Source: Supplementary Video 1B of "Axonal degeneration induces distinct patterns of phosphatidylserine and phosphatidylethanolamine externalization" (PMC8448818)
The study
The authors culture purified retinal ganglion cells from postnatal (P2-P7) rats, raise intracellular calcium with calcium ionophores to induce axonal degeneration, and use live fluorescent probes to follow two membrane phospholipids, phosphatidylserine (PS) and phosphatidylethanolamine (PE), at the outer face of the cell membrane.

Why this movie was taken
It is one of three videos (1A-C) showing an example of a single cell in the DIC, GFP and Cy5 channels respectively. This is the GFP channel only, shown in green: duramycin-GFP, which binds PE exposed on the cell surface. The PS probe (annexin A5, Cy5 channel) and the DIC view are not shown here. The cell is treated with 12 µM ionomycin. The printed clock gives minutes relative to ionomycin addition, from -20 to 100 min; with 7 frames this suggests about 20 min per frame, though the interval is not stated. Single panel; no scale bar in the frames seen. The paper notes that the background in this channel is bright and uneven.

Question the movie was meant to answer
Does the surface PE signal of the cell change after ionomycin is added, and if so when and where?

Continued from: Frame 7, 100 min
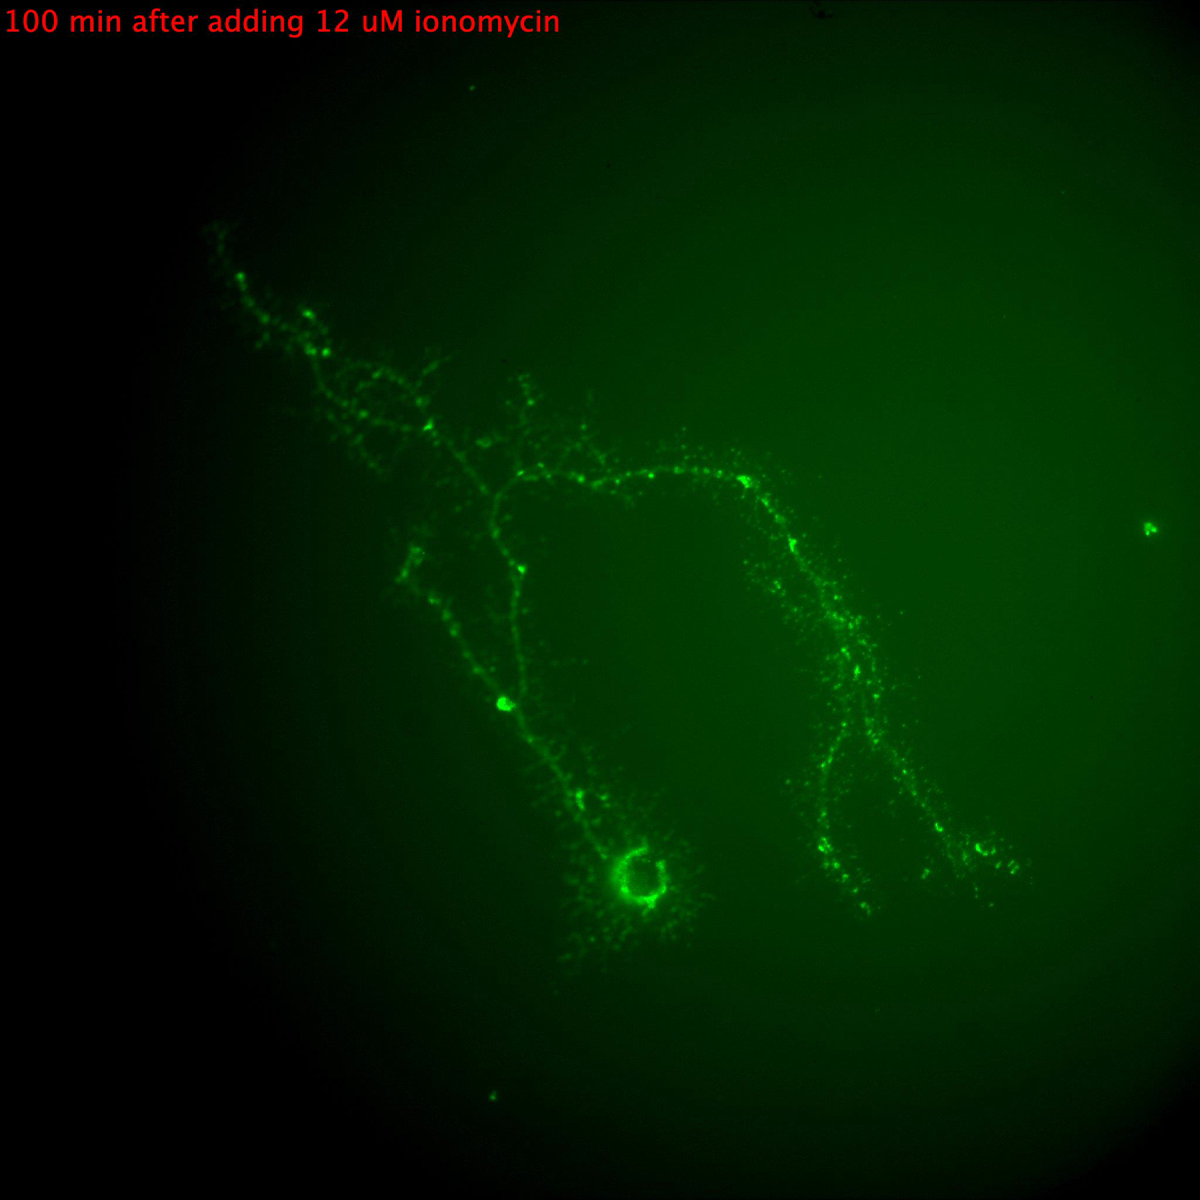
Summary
A healthy neuron's flippases hold PE on the inner leaflet of its plasma membrane. Ionomycin lets calcium in, which in other cells can open scramblases and reduce flippase activity, exposing PE to duramycin-GFP. At -20 min this retinal ganglion cell showed only a faint soma and long arching neurite, and the companion DIC video shows smooth neurites with spread growth cones. By 0 min, the labelled addition time, the probe marked the soma rim and punctate branches, and in DIC the growth cones had already rounded into bulbs. By 20 min the labelling was about 1.5- to 1.8-fold stronger, but a particle away from the neuron brightened almost as much. From 40 to 100 min, apart from a general brightening at 80 min that the particle shared, duramycin labelling stayed near a plateau. Meanwhile the axon beaded by 20 min, broke into separate beads and spheroids by 40 min, and some spheroids collapsed by 80 to 100 min. The duramycin track kept its course through all this, so it marks membrane in place rather than an intact arbor. The soma interior stayed darker than its rim, so the probe was probably binding surface membrane rather than flooding a ruptured cell. Calcium, scramblase activity and the internal cytoskeleton were not visible here.

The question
The movie answers partly. Surface PE labelling increases on soma and neurites together, with no compartment clearly leading at this sampling. The largest step is between -20 and 0 min, when the field also moved, growth cones rounded and annexin A5 labelling rose. That looks like real injury, but whether ionomycin had already acted cannot be told from the clock. The rise from 0 to 20 min is mostly shared by the isolated particle; only the soma exceeds it, slightly. Later frames show persistence, with at most about 15% cell-specific gain from 60 to 100 min. PE labelling did not clearly precede structural damage: both are present by 0 min. One cell without an untreated control cannot separate calcium-induced exposure from slow probe binding, and an onset within any 20-minute gap would be missed.

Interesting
First, PE labelling, phosphatidylserine labelling and rounded growth cones all appeared by the labelled time of addition. The frame may follow ionomycin by some minutes, handling may have stressed the neuron, or duramycin itself may draw PE outward. I am confident of the timing on the clock, not the cause. Vehicle-treated cells, lower probe doses and adding probe only at the end would separate these.

Second, the two lipid probes part ways on the degenerating axon. Annexin A5 rings the swelling spheroids and keeps brightening to 100 min, whereas duramycin stays on fixed puncta and draws no clear ring around the largest spheroid at a former growth cone. PE may be less exposed there, or duramycin may be limited, for example used up by earlier binding. I am confident of the difference, not its reason. Adding fresh duramycin late, or swapping the fluorophores, would test it.

Third, puncta flank the distal branches and surround the soma. Many are already present at 0 min, and most hold position from 60 to 100 min. They could be adherent protrusions, substrate-bound vesicles or membrane remnants; fine processes visible around the soma in DIC before ionomycin favour protrusions there. I am fairly sure they are associated with the cell, but unsure of their identity. A membrane dye, faster z-stacks and correlative electron microscopy would tell.

